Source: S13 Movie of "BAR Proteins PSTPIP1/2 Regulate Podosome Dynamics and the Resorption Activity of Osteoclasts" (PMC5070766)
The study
The authors work with osteoclasts, the multinucleated cells that digest bone, obtained by treating mouse Raw264.7 cells with RANKL. They deplete individual proteins with siRNA and examine the F-actin-rich podosomes and sealing zones, the latter being compact actin structures that border the area where the cell digests the surface.

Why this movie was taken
It belongs to a set comparing control osteoclasts with osteoclasts depleted of SHIP1 or SHIP2, phosphatases that act on the lipid PI(3,4,5)P3. This one shows SHIP2 siRNA. Cells were plated on hydroxyapatite-coated (bone-mimicking) discs, and infected 24 h later with an adenovirus encoding the mRFP-tagged actin-binding domain of ezrin, which labels F-actin (the main text says GFP-tagged here, the legends say mRFP). Single panel, greyscale, bright = more actin label. Time-lapse fluorescence videomicroscopy, 1 frame per min, 30 frames, about 30 min. No clock or scale bar is visible in the frames supplied.

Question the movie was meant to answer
How do the actin-rich sealing zones of a SHIP2-depleted osteoclast behave over time, in size, shape and position?

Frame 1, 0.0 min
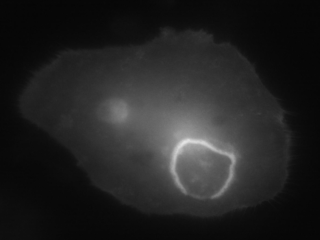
This osteoclast is a giant cell made by fusion of precursors, and it digests mineral by sealing off a patch of the surface beneath it. The seal is built from podosomes, short actin cores linked to integrin adhesions and packed so tightly that they merge into a band. In resorbing osteoclasts generally, the membrane inside this band folds into a ruffled border that secretes acid and proteases. Actin in the band turns over within minutes, so a ring can hold its place, expand or travel only while assembly and disassembly are coordinated around it. SHIP2 removes the 5-phosphate from PI(3,4,5)P3, yielding PI(3,4)P2, so its depletion may shift the lipid cues for that coordination; the movie asks how the ring then behaves.

The cell is well spread, with fine spikes along its margins, and has organised one small, off-centre sealing zone, outlined by the ezrin actin-binding probe. The belt is thick for most of its circumference but drops to a faint thread on the side nearest the cell edge, where podosomes are probably sparse, either disassembling or not yet filled in. Its inner-facing side is flattened to a corner, so the ring is already irregular. Faint actin patches lie inside. The diffuse round signal elsewhere is probably thicker cytoplasm or a nucleus, not a second ring. One frame cannot show whether any of this is due to SHIP2 loss.

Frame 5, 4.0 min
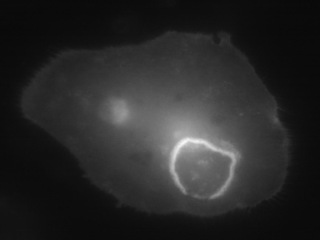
The osteoclast holds its sealing zone almost stationary while its outer margin keeps remodelling. Over four minutes the ring keeps its size, position and flattened, cornered outline. Because actin in such belts is known to turn over within minutes, this probably reflects balanced podosome assembly and loss rather than inert actin, though the probe cannot show turnover directly. The one flicker is a faint inward thickening of the shoulder opposite the corner at 1 min, which subsides by 3 min.

The weak arc facing the nearby cell edge neither fills in nor opens further. It looks slightly beaded, as if a few podosomes or small clusters bridge it, so my suggestion that it was actively disassembling or filling gains no support yet. Just outside the flattened side near the corner, a faint actin haze becomes somewhat more distinct, perhaps loose podosomes or actin around the belt; the belt itself has not moved into it.

Meanwhile, the margin across the cell body from the weak arc loses its ragged ruffle and draws back slightly, while just beside it, from 3 min, the cell pushes out a new small lobe that leaves a notch between the two. The edge is therefore retracting and protruding side by side, and changing faster than the seal.

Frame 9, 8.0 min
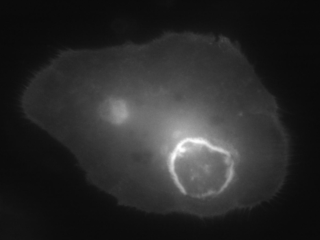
The sealing zone stops simply holding its place and rebuilds part of its belt from the inside, reversing the earlier pattern in which the cell edge changed faster than the seal. From 5 min, and most strongly at 6 min, actin frays inward along the whole corner side and, in the same minute, along the flattened side. Within a minute or two the corner-side actin condenses into a thinner, uneven arc slightly inside the old line; the corner weakens and a small dark break appears there. Podosomes were probably assembling on the inner face while older ones disassembled outside, shifting the belt locally without moving the whole ring.

The opposite shoulder follows: its inner face thickens broadly at 7 min and has shrunk to a bright, compact clump by 8 min. Corner and flattened sides flared together, so only the step to the shoulder suggests a spreading signal; separate bursts, or actin in folded membrane within the ring, could look similar. The weak arc gains a little patchy actin but lengthens, because the adjoining end of the corner-side belt thins too. Altered phosphoinositides might favour such uneven remodelling, but this cell alone cannot attribute it to SHIP2 loss.

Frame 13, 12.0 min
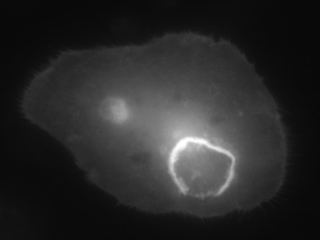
The osteoclast repairs its seal: the break at the corner closes between 9 and 11 min, and by 12 min a continuous, sharply angled belt runs through it. The corner again bulges outward, so the inward shift was a transient local excursion rather than the start of ring contraction. Adhesion to the mineral or surviving podosomes nearby may guide rebuilding along much the same path. Farther along the corner side, the belt thickens again step by step toward the weak arc, shortening the thin stretch that had opened there.

The bright clump inside the opposite shoulder is gone within a minute, leaving only haze, so it was a short-lived actin burst. A new burst then starts on the side below that shoulder, and at both ends: actin frays inward at the lower end, beside the weak arc, from 11 min, and the shoulder end thickens inward at 12 min. Starting at two separated places, with the end farther from the old clump first, argues against one front passing round the inner rim from the shoulder.

The weak arc remains thin and beaded along its middle. Actin patches inside the ring fade, while the ring as a whole keeps its size and position.

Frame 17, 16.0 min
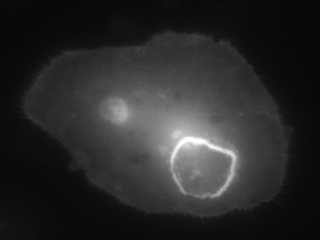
The osteoclast carries the new burst of actin remodelling along the seal's inner face, then rebuilds a leaner belt. On the side below the shoulder, the thickened belt splits by 13 min into an outer rim and a ragged inner band that now runs from the shoulder to the weak arc. Both ends of this band clear first; by 14 min the remainder is a compact double strand midway along the side, while the adjoining lower rim almost vanishes. Only bright clumps remain at 15 min, and by 16 min a thin, continuous rim has re-formed close to the old line.

Assembly that starts at both ends and finishes in the middle fits two activity fronts converging and dying out where they meet, as excitable actin waves do elsewhere, more than one wave circling the ring; frames a minute apart cannot prove propagation. The corner-side belt meanwhile regains its length and reaches into the weak arc, which strengthens most at that junction, perhaps reusing released actin, though neither recycling nor SHIP2's role is shown. Despite this turnover the ring barely shifts, perhaps because persistent adhesions guide rebuilding.

A small round actin-rich body also sharpens just outside the shoulder, its identity unclear, and the cell's concave flank begins to push out a ruffled lobe.

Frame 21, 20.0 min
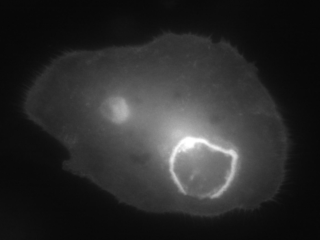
The osteoclast starts another burst of actin assembly at the shoulder that flared at 7 to 8 min and again took part at 13 min. The leaner belt on the side below it first regains thickness by 18 min. The shoulder then broadens inward at 19 min, and by 20 min it carries a bright, ragged clump on its inner face. A return about 7 min after the last flare fits either a local site that fires repeatedly or a signal that reaches it from elsewhere. The lower corner side frays slightly inward in the same minute, so activity there does not clearly come first, and no continuous front links the two.

The middle of the weak arc fades from 17 min, so its brightening was transient and it remains the seal's least stable part, but the end of the corner-side belt keeps the length it regained at 16 min. The corner sharpens and pushes slightly outward, while the ring otherwise keeps its size and position. The round body outside the shoulder dissolves into haze as the new clump grows, although nothing shows that it supplied the actin.

On the cell's concave flank, the ruffled lobe extends further until about 19 min and then stops, so the margin is still protruding while the seal stays put.

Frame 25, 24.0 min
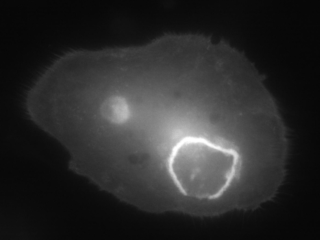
The osteoclast clears the shoulder burst and begins remodelling the corner side again. The inner clump shrinks by 21 min, leaves small remnants along the shoulder and flattened side, and is gone by 24 min. A smooth, continuous belt remains, so this burst again ends without displacing the seal.

On the corner side, a brief inner bulge at 21 min subsides. By 23 min the belt there blurs and broadens outward, and by 24 min a thicker inner clump sits opposite an outer actin haze. Podosomes are probably assembling and dissolving on both faces, as loosening of the compact belt would allow. Activity here now follows the shoulder, whereas the first round ran from corner side to shoulder. That further weakens the idea of a single wave circling one way and favours local sites firing separately.

The middle of the weak arc stays thin and beaded. The ring encloses about 4% more area than at 20 min, with its corner and flattened side edging outward. On the cell's concave flank, the lobe that had pushed out begins to withdraw.

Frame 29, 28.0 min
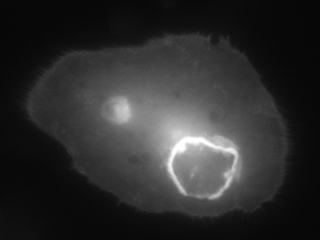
The osteoclast remodels its corner side strongly for the second time, and the shoulder follows. The corner-side clump nearly merges into the belt at 25 min, then the belt loosens and broadens inward at 26 min. By 27 min the inner actin condenses into a compact clump while the belt above it thins. At 28 min the shoulder fires again, more weakly than before, as the corner-side clump shrinks.

Corner side before shoulder matches 6 to 8 min, so some signal passing between them is possible. This time, however, the flattened side between them shows only small specks at 26 to 27 min, and the shoulder flares at 13 and 20 min had no clear lead from the corner side. The shoulder has now fired at roughly 7, 13, 20 and 28 min, a fairly even spacing of 6 to 8 min, which suits a local site with its own recovery time; so few events, seen once a minute, cannot settle it.

Outside the flattened side, the haze gains a clear outer edge, perhaps loose podosomes or a membrane fold, without drawing the seal noticeably outward. The ring stays in place, the middle of its weak arc still thin. The lobe on the concave flank is almost gone, while fine spikes lengthen beside the notch across the cell body from the weak arc.

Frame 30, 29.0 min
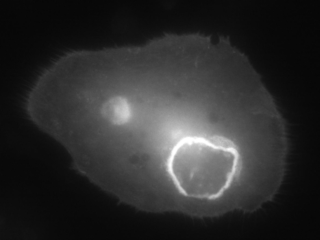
The osteoclast ends both inner bursts within this minute and returns its seal to a smooth belt. The shoulder clump disappears, leaving a small inner bump toward the flattened side and faint haze inside, while the corner-side clump shrinks to a low swelling on the belt. This last shoulder burst leaves less behind than the one at 20 min, but it was also smaller, so its quick loss need not mean faster disassembly.

Over the whole movie, this SHIP2-depleted cell keeps one ring with nearly the same position and cornered outline. It does not travel, but it grows slowly: the area inside the belt rises by about 12%, mostly after 15 min, as the corner, the flattened side and the side opposite the corner each edge outward. Remodelling stays local, mostly on the inner face. The thin arc shortens by about a fifth as the corner-side belt extends into it, while its middle never fills. Persistent adhesions may hold the path while podosomes turn over, with altered PI(3,4,5)P3 and PI(3,4)P2 possibly limiting coordinated movement. Only comparison with control rings, across many cells, could attribute this behaviour to SHIP2 loss, and actin alone does not show whether mineral is being digested.

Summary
The osteoclast seals off a patch of mineral with a belt of podosomes, whose actin cores are known to turn over within minutes. This SHIP2-depleted cell kept one small, off-centre ring throughout. The ring was quiet until about 4 min, apart from a faint shoulder flicker at 1 min, then remodelled in repeated local bursts, mostly on its inner face. The corner and flattened sides frayed inward together at 6 min; the corner briefly broke and resealed by 12 min. The shoulder fired at about 7, 13, 20 and 28 min, each burst clearing within minutes. At 11–15 min the side below the shoulder frayed from both ends toward its middle, split into two strands, and was nearly lost before a thin rim re-formed at 16 min. The corner side flared again from 23 to 28 min, and by 29 min the belt was mostly smooth. Persistent adhesions probably guided rebuilding. Meanwhile, the cell margin put out and withdrew small lobes. Signal also rose by about a third across the cell and reached the top of the display range at the shoulder, so a brighter belt need not mean more actin.

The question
The ring stays in place and keeps its cornered outline. The area it encloses grows by about 12%, mostly after 15 min, through small outward shifts of the corner, the flattened side and the side opposite the corner. It does not travel, collapse, split or fuse. Its belt varies locally in thickness, and the thin arc shortens by about a fifth, though its middle never fills. In the control movie of the same set (S11), several rings appear, expand, fuse and vanish; belt outlines ten frames apart overlap by only about 17%, against 72% here. Three other control movies of the paper (S1, S6, S8) give 7–27%, and the SHIP1-depleted cell (S12) 61%. If frame intervals are similar, this ring is much steadier than control rings, which fits a role for SHIP2 in seal dynamics. It remains one cell, without a knockdown measurement, so cell-to-cell variation is not excluded.

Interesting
1. Inner-face bursts recur at the shoulder every 6–8 min, only twice clearly after corner-side activity, and the 11–15 min burst converges from two ends. They could reflect an excitable actin signal with local recovery times, although membrane folds could look similar. In human osteoclasts on bone, neighbouring cores fluctuate together with a period near 100 s (PMC9255968), too fast to resolve here. The bursts are clear; propagation is uncertain. Test with faster TIRF imaging, kymographs around the ring, and PI(3,4,5)P3 and PI(3,4)P2 probes in control and depleted cells.

2. The middle of the arc nearest the cell edge stays thin. It could be a leaky stretch of seal with few podosomes, or lie slightly out of focus, though the margin beside it is sharp. Its persistence is clear; leakiness is a guess. Test with vinculin or integrin labelling, z-stacks, and entry of a fluorescent dextran beneath the ring.

3. A haze outside the flattened and corner sides strengthens from about 17 min and becomes a bounded fringe by 24–29 min, on the same sides that edge outward. It may be loose podosomes preceding expansion, or a membrane fold. Confidence is low. Test with longer imaging, membrane and cortactin markers, and subsequent imaging of the resorbed mineral.

